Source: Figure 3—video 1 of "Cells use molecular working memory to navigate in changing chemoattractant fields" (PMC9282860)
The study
The authors combine mathematical models of the epidermal growth factor receptor (EGFR) network with live imaging of human breast epithelial cells in microfluidic chambers, to ask how cells respond when growth factor signals appear, stop or change place.

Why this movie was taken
It is the example cell for the single-gradient migration experiment. MCF10A cells, with no inhibitor, were given a gradient of fluorescently labelled EGF (EGF-Alexa647) for 5 h, its slope made shallower over time; the EGF was then washed out with imaging medium and filming went on for 9 h. Single grey panel that looks like transmitted light; the EGF is not shown. The coloured line is the tracked path of one cell: green during the gradient, red after wash-out. The printed clock runs from -5 to 838 min; zero is probably gradient onset, so wash-out would be near 300 min. The direction of the EGF source is not marked in the frames seen, and the frame interval is not stated for this movie. Scale bar 100 µm.

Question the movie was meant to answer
How does the tracked cell move while the EGF gradient is present, and how does it move after the gradient is removed?

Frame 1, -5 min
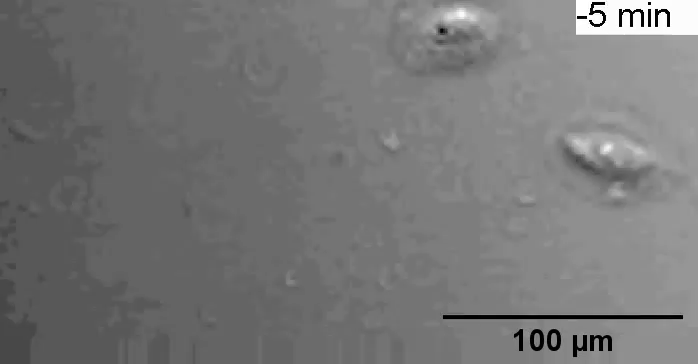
Two isolated MCF10A breast epithelial cells sit on the chamber floor, just before the EGF gradient probably begins. With no neighbours touching them, each must set its own direction. In these cells, EGF binding activates EGFR, a receptor tyrosine kinase, while phosphatases oppose its phosphorylation. From other work, active EGFR signals through PI3K, Rac and related pathways to drive actin assembly at a leading edge, while myosin contraction pulls up the rear. A gradient can bias receptor activity toward one side and so choose the front.

The experiment asks whether that polarity needs the gradient continuously or can outlast it. Stopping or wandering promptly after wash-out would suggest continuous dependence; persistent travel in the same direction would suggest a memory, held by the receptor network or the cytoskeleton.

For now, the cell nearer the scale bar is spindle-shaped, about 40 µm long, with a thick, refractile body and tapered ends. It is elongated, but neither end carries a clear broad lamellipodium, so its axis does not reveal a front. The other cell is rounder, with a thin spread margin around its raised centre. Both look attached. No track is drawn yet, and a single frame cannot show whether either is already moving; EGFR activity itself is not visible here.

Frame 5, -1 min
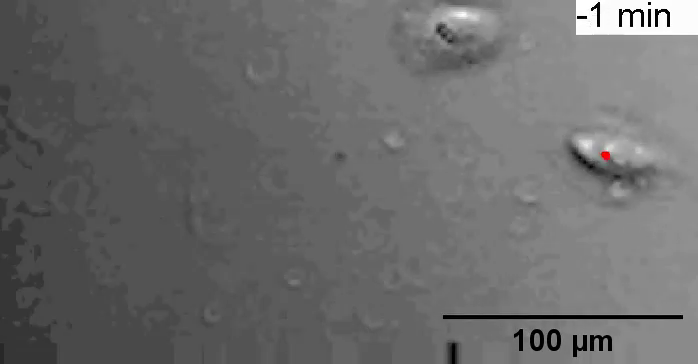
The spindle-shaped cell, now identified as the tracked cell, stays essentially in place just before the gradient probably starts. Its centre moves no more than a few micrometres in these four minutes, and it keeps the same long axis without extending a broad lamellipodium from either end. The rounder neighbour also holds its position and spread margin. The sharper dark edge along the tracked cell goes with a change in focus or lighting across the field, so it is not evidence of contraction.

This is too short to call the cell non-motile: MCF10A cells typically crawl at a micrometre or less per minute, so little displacement is expected. It does give a starting position and axis for judging the later path. The track mark already has the colour listed for the washed-out phase, so that colour probably means "no EGF gradient", which fits onset at time zero.

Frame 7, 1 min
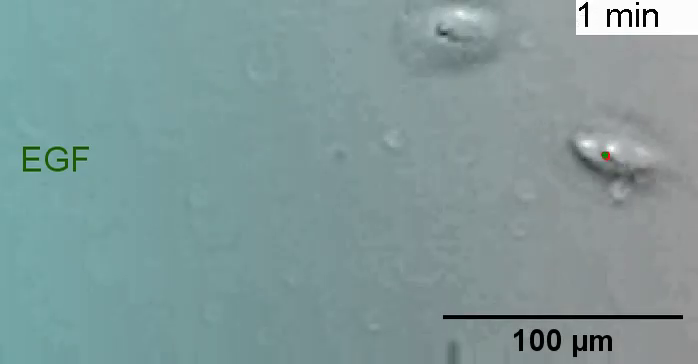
The EGF gradient is now on, and for the first time the cells have an outside cue to direction. The label and the shading, strongest at the far side of the field and fading toward the cells, put the source there. The shading could be a drawn overlay rather than measured EGF-Alexa647, so it gives direction but not concentration. The track's colour change supports the earlier guess that onset is at time zero.

The tracked cell lies at the shallow, low-EGF end, roughly 65 µm farther from the source than its neighbour. Its long axis runs roughly along the gradient, with one tip facing the source, but it held that axis before EGF arrived, so this is not a response. Neither cell has moved or extended a clear new lamellipodium. In other work, EGFR phosphorylation begins within a minute or so of EGF binding, while visible polarity and displacement take longer, so signalling may have begun unseen.

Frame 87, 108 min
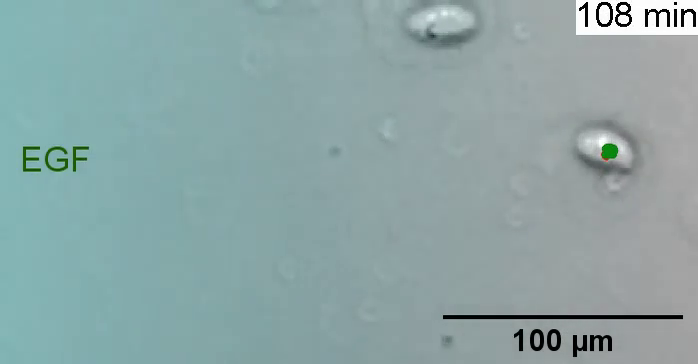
The tracked cell responds under EGF by spreading a thin lamella around itself while its thick body rounds up, but it does not yet migrate. The spindle is lost within about 20 min, becoming a broader oval and then, after about 50 min, a refractile body roughly 25 µm long, with most of the shortening at the tip facing away from EGF. A faint, thin margin emerges beyond the body at about 30-50 min and by about 60 min lies roughly 25-30 µm from its centre on every side where it can be traced. Protrusion, probably Rac-driven, has therefore begun, but no single side has won; radial spreading of this kind would precede choice of a front. The margin facing away from EGF starts to fade by 108 min, possibly the first bias. The track shifts only about 3 µm, not toward the source, comparable to the background drift.

The neighbour, in nominally higher EGF, has a wider thin skirt reaching furthest toward the source, and its body has crept perhaps 3-5 µm the same way. EGF receptors may well be active in both cells, but in the tracked cell any signalling has not yet become directed traction, perhaps because its local EGF is low or adhesion has not become uneven.

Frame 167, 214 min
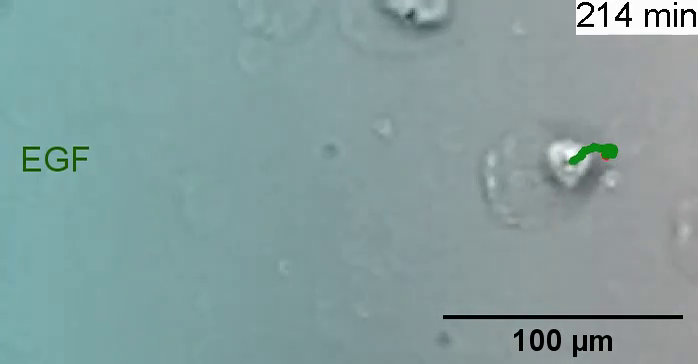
The tracked cell has polarised and begun migrating toward EGF, so the local signal was sufficient and the earlier lack of travel was a delay. Its nearly radial thin margin becomes one-sided between about 110 and 155 min: the source-facing side extends roughly 15 µm while the opposite side withdraws toward the body. The result is a fan facing the source, its edge roughly 25-30 µm ahead of the thick cell body by 214 min. The body follows more slowly, covering about 15 µm, mostly up the gradient, with little background drift. Its rear also leaves its old position, so this is net crawling, not just spreading.

The front thus forms by redistributing protrusion the cell already had, as expected if biased EGFR signalling strengthens Rac and Arp2/3-dependent actin assembly on one side while the other side loses support; adhesions then probably give traction and myosin pulls the body and rear forward. By 214 min the leading rim is beaded and refractile, probably membrane ruffles.

The neighbour's body also shifts partly sourceward, about 10 µm, but sideways too. Similar timing fits a shared cue, though this one gradient direction cannot exclude chance.

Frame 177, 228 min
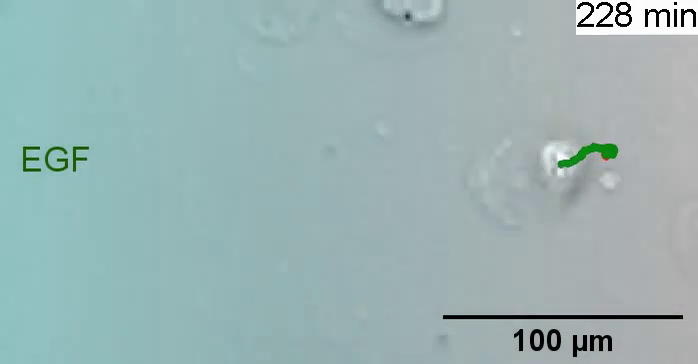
The tracked cell keeps crawling up the EGF gradient with the same front, so its polarity is holding while the cue is present. Its body advances about 4–5 µm in 14 min, roughly 0.3 µm/min, with almost no background drift. The lamellipodium stays slightly further ahead: its edge gains about 3–4 µm by 222 min, barely moves by 225 min, and is a few micrometres further by 228 min, although softer focus makes that last step uncertain.

The beaded rim becomes a continuous refractile arc at 222–225 min, probably as separate ruffles join into a thickened edge. It looks faint and broken by 228 min, but the whole field changes contrast too, so this is not evidence that the front collapsed.

Continued Rac-driven actin assembly at the front, with adhesion and myosin drawing the body after it, would explain this steady pattern. The neighbour's body barely moves, so any migration there is slower or intermittent. Whether the tracked cell's front still needs EGF remains untested until wash-out.

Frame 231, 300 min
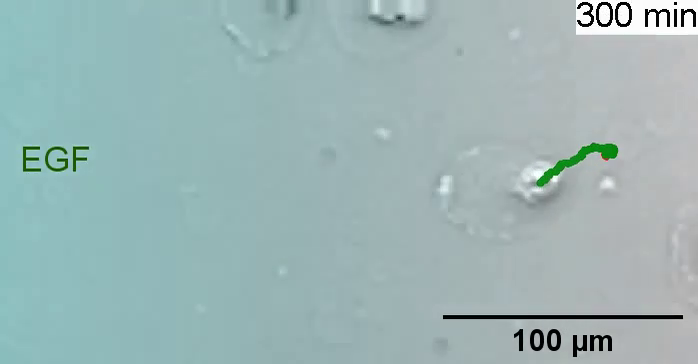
The tracked cell stays polarised toward EGF to the end of the gradient phase, so one front has now lasted about 160 min. Its body travels roughly 12 µm in 72 min, about 1.5–2 µm of which matches background drift. At about 0.15 µm/min, this is slower than before but steady. The lamellipodium gains a similar distance, mostly by 276 min, then only about 2 µm more, so protrusion seems to ease while the body keeps following.

The path is diagonal, yet the front still faces the source: the body started to one side of the fan and ends closer to its midline. That fits adhesion-anchored traction and myosin contraction pulling the body in behind the front, rather than a new choice of direction. Ruffles along the rim shrink to one strong fold at its tip by 300 min.

The slowing could reflect the shallower gradient, receptor downregulation or ordinary fluctuation. The neighbour also shifts about 6 µm sourceward. The track colour still marks EGF as present, so memory remains untested.

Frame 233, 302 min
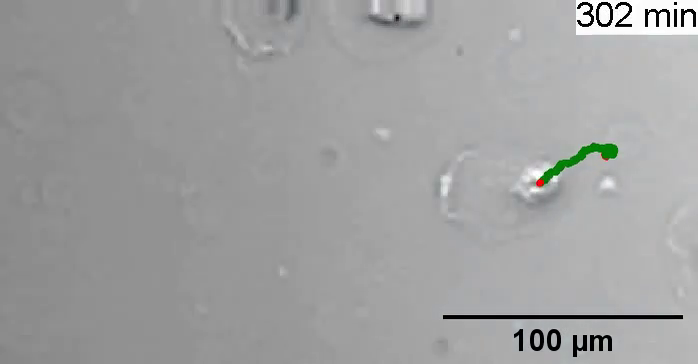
The tracked cell enters the wash-out phase with its polarity intact, so this is the starting point for the memory test, not yet its result. Two minutes after the last gradient frame, its body has not measurably moved and its lamellipodium still reaches about 35–40 µm ahead of the body, toward where EGF was. The refractile fold remains at the tip. The rim beside it looks more continuous, but contrast changed across the field, so this is not evidence of new ruffling.

The shading and label vanish together as the track changes colour, which favours a drawn overlay marking the protocol; how fast EGF actually clears around the cell is not shown. At its recent 0.15 µm/min, the cell would move only about 0.3 µm in this time. Bound or internalised EGF may also keep some receptors signalling, and existing actin and adhesions could hold the front briefly without any longer memory. The neighbour is also essentially unchanged.

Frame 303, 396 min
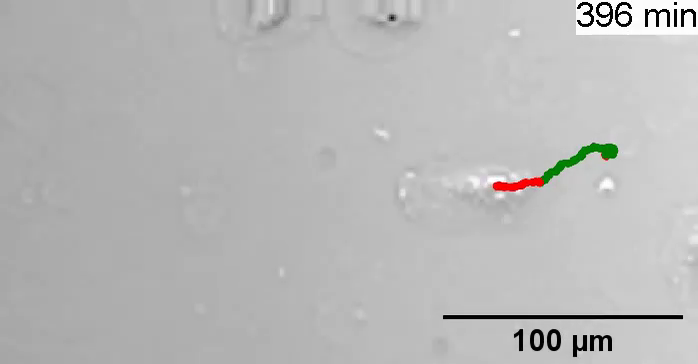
The tracked cell keeps crawling toward where EGF used to be strongest, so its polarity and motility have outlasted the nominal wash-out by about 95 min. Its body travels about 18 µm, with under 1 µm of background drift, at a steady 0.2 µm/min, no slower than late in the gradient. The path now runs almost straight along the former gradient, as expected once the body has come in line behind its front.

The front is remodelled, not lost. Its edge gains roughly 10 µm by 334 min, then advances more slowly; the broad fan narrows and the thick body stretches forward. Actin assembly probably continues over a smaller front, while adhesion and contraction carry the body onward.

Continued protrusion makes simple coasting on old actin unlikely, because lamellipodial actin usually turns over within minutes. Persistent EGFR activity, self-sustaining Rac–actin polarity, endosomal signalling or residual EGF could all explain it. The neighbour is too cut off by the field edge for comparison.

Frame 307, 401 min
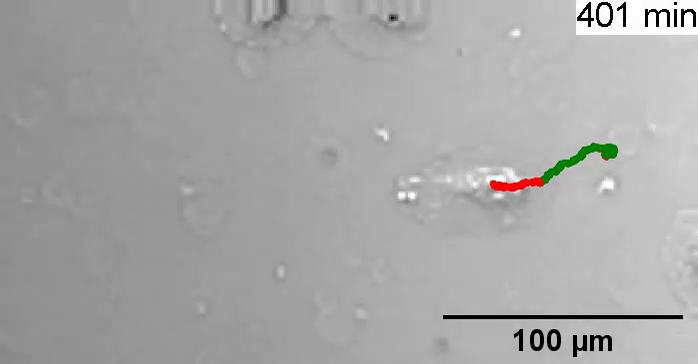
The tracked cell is still crawling in its former up-gradient direction, with the same front, about 100 min after nominal wash-out. Its tracked body position advances roughly 2 µm in 5 min while fixed debris stays put. That is compatible with the earlier 0.2 µm/min, because tracking error is a large share of so short a step. The leading edge gains at most about 1 µm, so the body is mainly following a front already in place.

At the leading tip, the rim first sharpens by 398 min, then shows small refractile knots and streaks by 401 min. These are probably folding ruffles, which would mean local actin remodelling continues, but a focus shift sharpens the whole field and could exaggerate them. Nothing here separates self-sustained polarity from lingering EGFR signalling.

A third cell, behind the tracked one at the field edge, shows a thin spread margin more clearly. Focus may explain this, so its migration cannot yet be judged.

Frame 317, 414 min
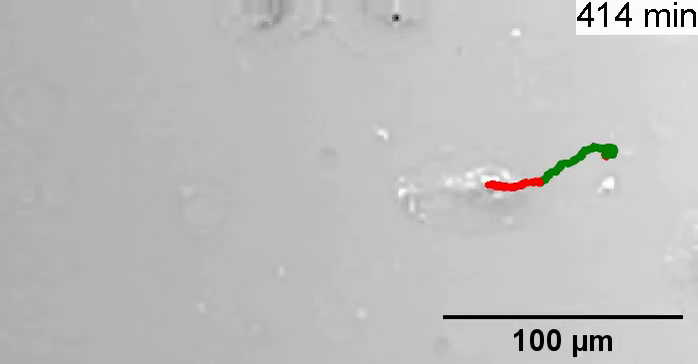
The tracked cell keeps its polarity about 115 min after nominal wash-out, but its front has paused while the body creeps after it. The tracked body position moves about 2 µm in 13 min, still toward the former EGF source, with debris fixed. That is near the earlier 0.15-0.2 µm/min, though most of the step falls in the last couple of minutes, so its timing is within tracking error. The leading edge gains nothing measurable.

The front is not inert: the refractile knots at its tip merge into a compact cluster by 409-412 min, then spread into streaks along the rim by 414 min. This probably reflects ruffles folding and moving back, where actin still assembles but new membrane fails to anchor to the substrate; softening focus may exaggerate the change. Such pauses also occur in steadily migrating epithelial cells, so this one does not show that the memory is fading.

The third cell's margin fades as focus softens, supporting focus as the reason it had appeared clearer.

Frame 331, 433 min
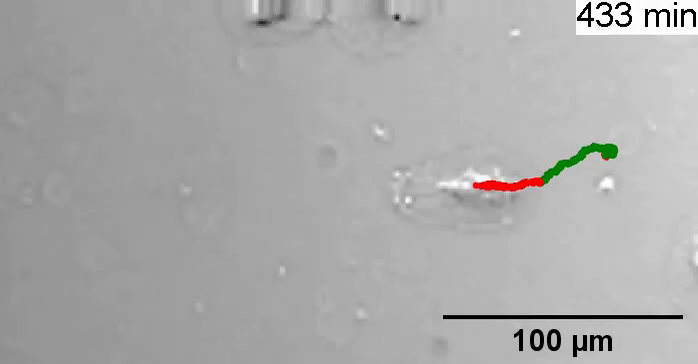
The tracked cell still migrates toward where EGF was strongest about 130 min after nominal wash-out, and its body is catching up with its front. Its tracked body position advances roughly 4-5 µm in 19 min after allowing for slight drift of fixed debris, about 0.2-0.25 µm/min, so the motor machinery has not run down. The leading edge gains only 1-2 µm, mostly by 425 min, so the earlier pause has eased slightly at most.

The thick body draws out into a sharper refractile ridge pointing along the path. Myosin contraction against front adhesions is probably pulling it forward, although sharper focus at the end exaggerates the ridge. Ruffles at the tip keep rearranging: beads spread along the rim by 420 min, gather into a cluster by 425-430 min, then lie in two short rows by 433 min. This suggests continuing actin turnover confined to the original front; no competing front is visible. The source of this persistence remains unresolved without an EGFR readout.

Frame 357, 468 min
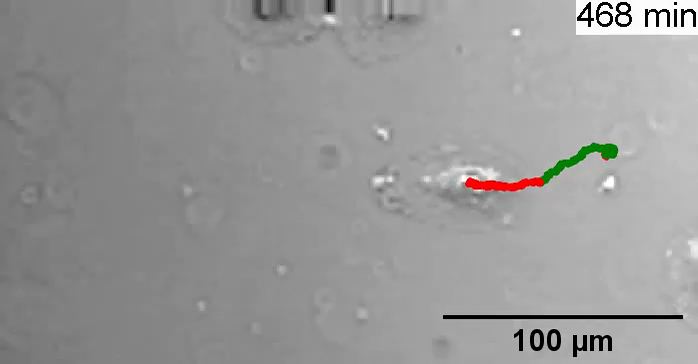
The tracked cell has restarted protrusion in its original direction about 165 min after nominal wash-out, so the earlier pause was not its polarity running down. Allowing for slight backward drift of fixed debris, the leading edge gains roughly 9-10 µm, most of it by 452 min. The body's tracked position barely changes until then, steps forward about 3 µm by 457 min and then nearly stops, averaging only about 0.1 µm/min. The order has reversed since the last interval: the front now extends first and the body lags.

This alternation suggests that protrusion and body traction are loosely coupled. Rac-driven actin probably pushed out new membrane that adhered, after which contraction moved the body. The thick body loses its pointed ridge and becomes rounder, perhaps as forward tension relaxes. Tip ruffles keep changing, while the front remains on the former EGF side.

Renewed advance favours an actively maintained front over a leftover one, but does not show whether EGFR signalling sustains it.

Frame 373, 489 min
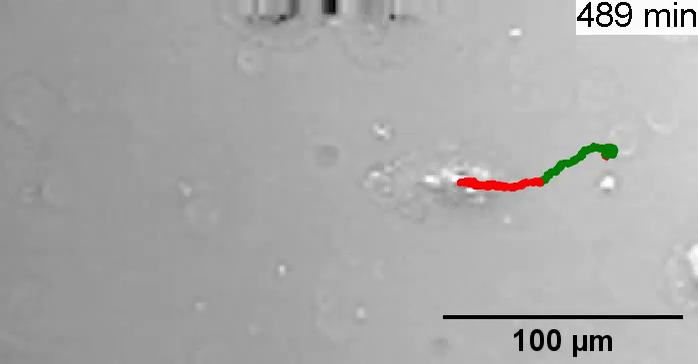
The tracked cell keeps crawling toward the former EGF source about 190 min after nominal wash-out, and its body has resumed following the front. After allowing for slight drift of debris in the same direction, the tracked body position advances about 3-3.5 µm in 21 min (roughly 0.15 µm/min). Most of that comes after 478 min, though such short steps approach tracking error. The leading edge gains only about 2-3 µm, more slowly than in its recent spurt, fitting alternating protrusion and traction.

The compact ruffle at the tip is strong at 473 min, thins to a pointed rim by 478 min and becomes a ring of small beads by 489 min. Actin there is probably still turning over, although softer focus affects the final look. No rival front is visible.

The third cell's visible body shifts about 5 µm across the former gradient axis. Cropping leaves shape change possible, but if it is migrating, motility after wash-out need not point toward the old source.

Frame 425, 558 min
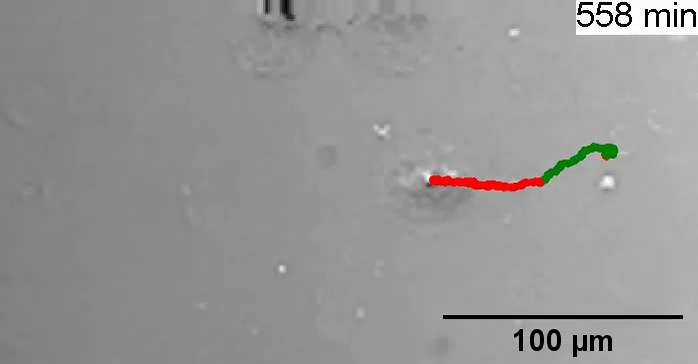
The tracked cell finishes one more bout of crawling toward the former EGF source, then loses its elongated, ruffled front and respreads sideways, the first sign that its polarity may be weakening. The body advances about 11 µm with debris essentially fixed, mostly between 500 and 537 min at about 0.25 µm/min, then nearly stops.

The ruffled forward fan fades from about 510 min, and by 558 min the strongly textured part of the front lies roughly 10 µm behind its old position. A faint thin margin stays only a few micrometres behind the old front, however, while the rear moves up and the cell widens across its path from about 39 to 46 µm. The lamella has therefore not vanished: a long cell with one active end is becoming a round one with a thin margin on most sides. Ruffling at the front has probably fallen, together with the bias that kept protrusion there, while contraction drew the body in. Fading EGFR-Rac signalling could cause this, or just a longer pause: the cell recovered from one before.

The third cell leaves view by 524 min, apparently away from the old source, so motility without that direction remains possible.

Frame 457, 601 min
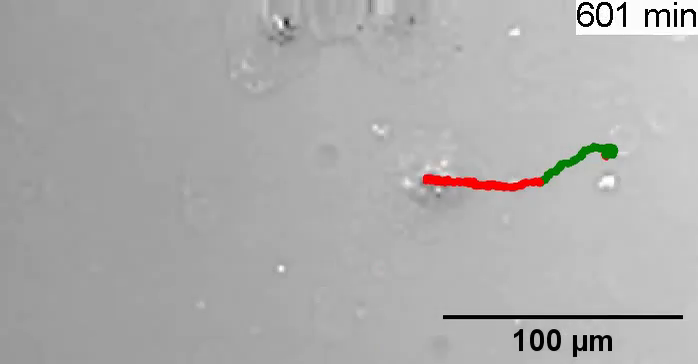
The tracked cell has almost stopped, about 300 min after nominal wash-out, strengthening the earlier sign that its polarity is weakening. Its tracked position moves only about 2.5 µm toward the former EGF source, nearly all by 574 min, then stays put for the remaining 27 min with debris essentially fixed. That average of roughly 0.06 µm/min is well below its earlier 0.15-0.25 µm/min. No elongated fan re-forms; instead the cell widens further across its old path, to about 50 µm, with a faint thin margin around a low body. Refractile spots flicker around several sides, and may be small ruffles or surface folds, although granules or focus could contribute. Protrusion is probably still going on, but spread round the edge rather than gathered into one front, which gives traction no net direction.

One cell at the field edge gathers its margin into a ruffled lobe from about 585 min, reaching several micrometres beyond its old outline, partly toward the old source. Protrusion is therefore still possible in this medium, making a general shutdown less likely. Decaying EGFR-Rac polarity or a longer pause could each explain the tracked cell's stall.

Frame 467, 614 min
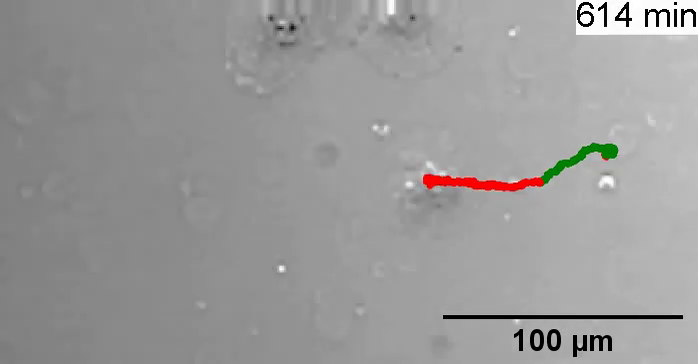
The tracked cell remains stalled about 315 min after nominal wash-out, with no single front re-established. Its tracked position only jitters by about 1 µm while debris stays fixed. Counting from 574 min, the body has now held its place for about 40 min, roughly twice as long as its earlier body pauses after wash-out. That favours loss of polarised motility over a routine pause, without proving it.

The cell has not gone inert: it keeps its broad thin margin, about 50 µm across, and refractile spots on the body brighten, fade and regroup between frames, lying mostly on its source-facing and one lateral side by 614 min. They could be small, short-lived ruffles from actin assembly that no longer concentrates on one side of the lamella, though focus changes make part of the flicker. Balanced protrusion on all sides, from a falling EGFR-Rac bias, would fit better than a cell that cannot spread.

The cell at the field edge keeps its ruffled lobe, whose rim brightens and gains at most about 2 µm, so that cell's protrusion persists in the same medium.

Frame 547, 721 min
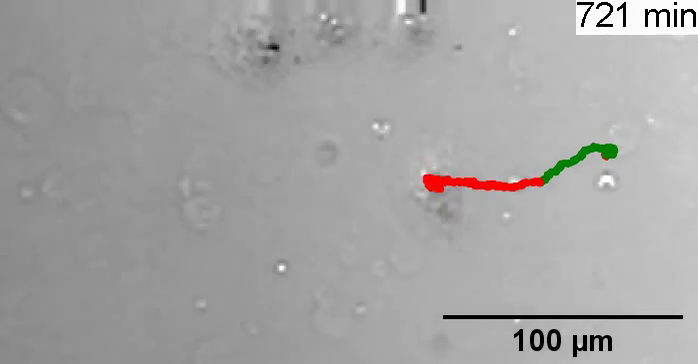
The tracked cell has lost its directed migration about 420 min after nominal wash-out. Its track never passes the point already reached; instead it thickens into a small knot, as the body wanders about 3–6 µm backward and sideways while debris stays fixed. The source-facing margin draws back roughly 5 µm between 633 and 668 min, a few micrometres more by about 700 min, and does not recover. Over the same time the thin margin on one flank holds and creeps out by about 3 µm. With the stall now lasting nearly 150 min, loss of polarity is a better reading than a long pause.

The old front is thus the side the cell gives up, and what protrusion remains is weak and lies mostly across the former gradient axis. Refractile spots still come and go around the body, so actin activity probably continues. Decayed EGFR–Rac bias, or a collapsed Rac–actin feedback, would both explain this; no EGFR readout separates them.

The edge cell with the ruffled lobe behaves differently: its visible body shifts about 8–9 µm behind that lobe, partly toward the old source, before the rim becomes indistinct by 721 min. Migration is therefore probably still possible in this medium. Another cell comes into view beside it from about 686 min.

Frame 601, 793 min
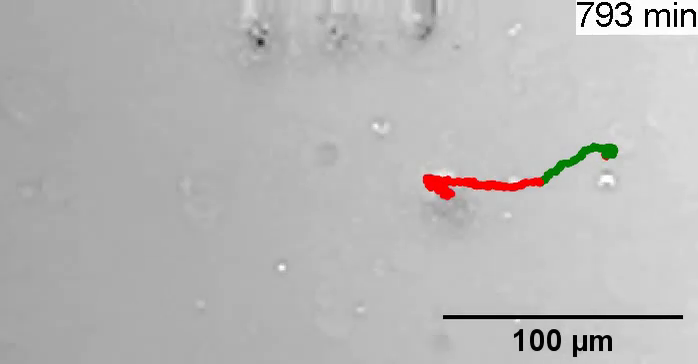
The tracked cell now drifts slowly off its old course, about 490 min after nominal wash-out, so its movement no longer follows the former gradient. Its tracked position shifts roughly 4–5 µm sideways and back away from the old source, while debris stays fixed. Most of the sideways step comes between 756 and 769 min, followed by a smaller backward shift. The dark body shifts by a similar amount, about 6 µm, mostly backward, so the drift is not only tracking error. The mean, about 0.06 µm/min, is far below its earlier directed speed.

A thin, arc-shaped margin is visible on the flank toward which the sideways step goes, some 15–17 µm from the body centre, and it gains about 2 µm by 755 min before fading. It carries no strong ruffles like those of the earlier front. The cell may therefore be following a weak, briefly favoured protrusion in a direction unrelated to the old gradient, as expected once EGFR–Rac bias has relaxed and local fluctuations choose the side; this is not a decisive reversal.

The ruffled edge cell also looks more compact, its visible body 4–5 µm nearer the field edge. Its advance has apparently not lasted either, though cropping and focus limit that reading.

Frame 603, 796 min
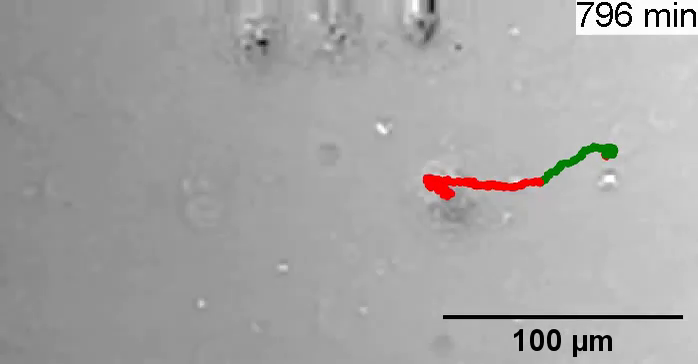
The tracked cell does not measurably migrate in these three minutes, about 495 min after nominal wash-out. Its track gains no visible length, and fixed debris shifts by less than 1 µm. At its recent 0.06 µm/min the cell would cover only about 0.2 µm, so this neither confirms nor ends the slow drift off its old course.

Focus sharpens across the field, so the extra granularity of the tracked cell and the cells at the field edge is not evidence of new ruffling. The tracked cell shows no ruffled fan on the side facing the former EGF source, and only a faint, smooth thin margin on the flank toward which it has drifted. This modestly supports weak motility over a reversal with a strong new front. The edge cells also hold their positions.

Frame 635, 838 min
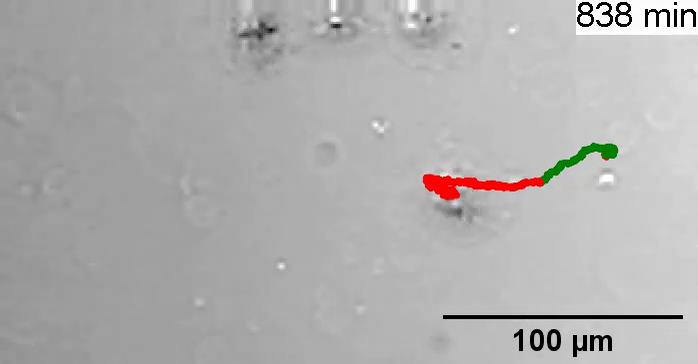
The tracked cell ends the movie without directed migration, about 540 min after nominal wash-out. Allowing for slight debris drift, its tracked position shifts only about 3 µm away from the old source in 42 min, and the track thickens into a knot, so part of this may be jitter. Dark, granular texture on the body changes repeatedly, and a faint thin margin persists on the flank and on the side away from the old source without becoming a ruffled front. Edge cells show no clear net migration.

Over the whole movie, the cell first spread thinly on most sides, polarised after a delay, moved about 30 µm toward EGF, then continued almost straight for roughly 45 µm until about 574 min before losing direction and returning to a rounder, thinly spread form. This fits a transient memory of several hours, not permanent polarity. In the study's framework, slowly decaying EGFR polarisation probably underlies it, but residual or internalised EGF and Rac–actin feedback remain possible. This single cell cannot rule out spontaneous persistence.

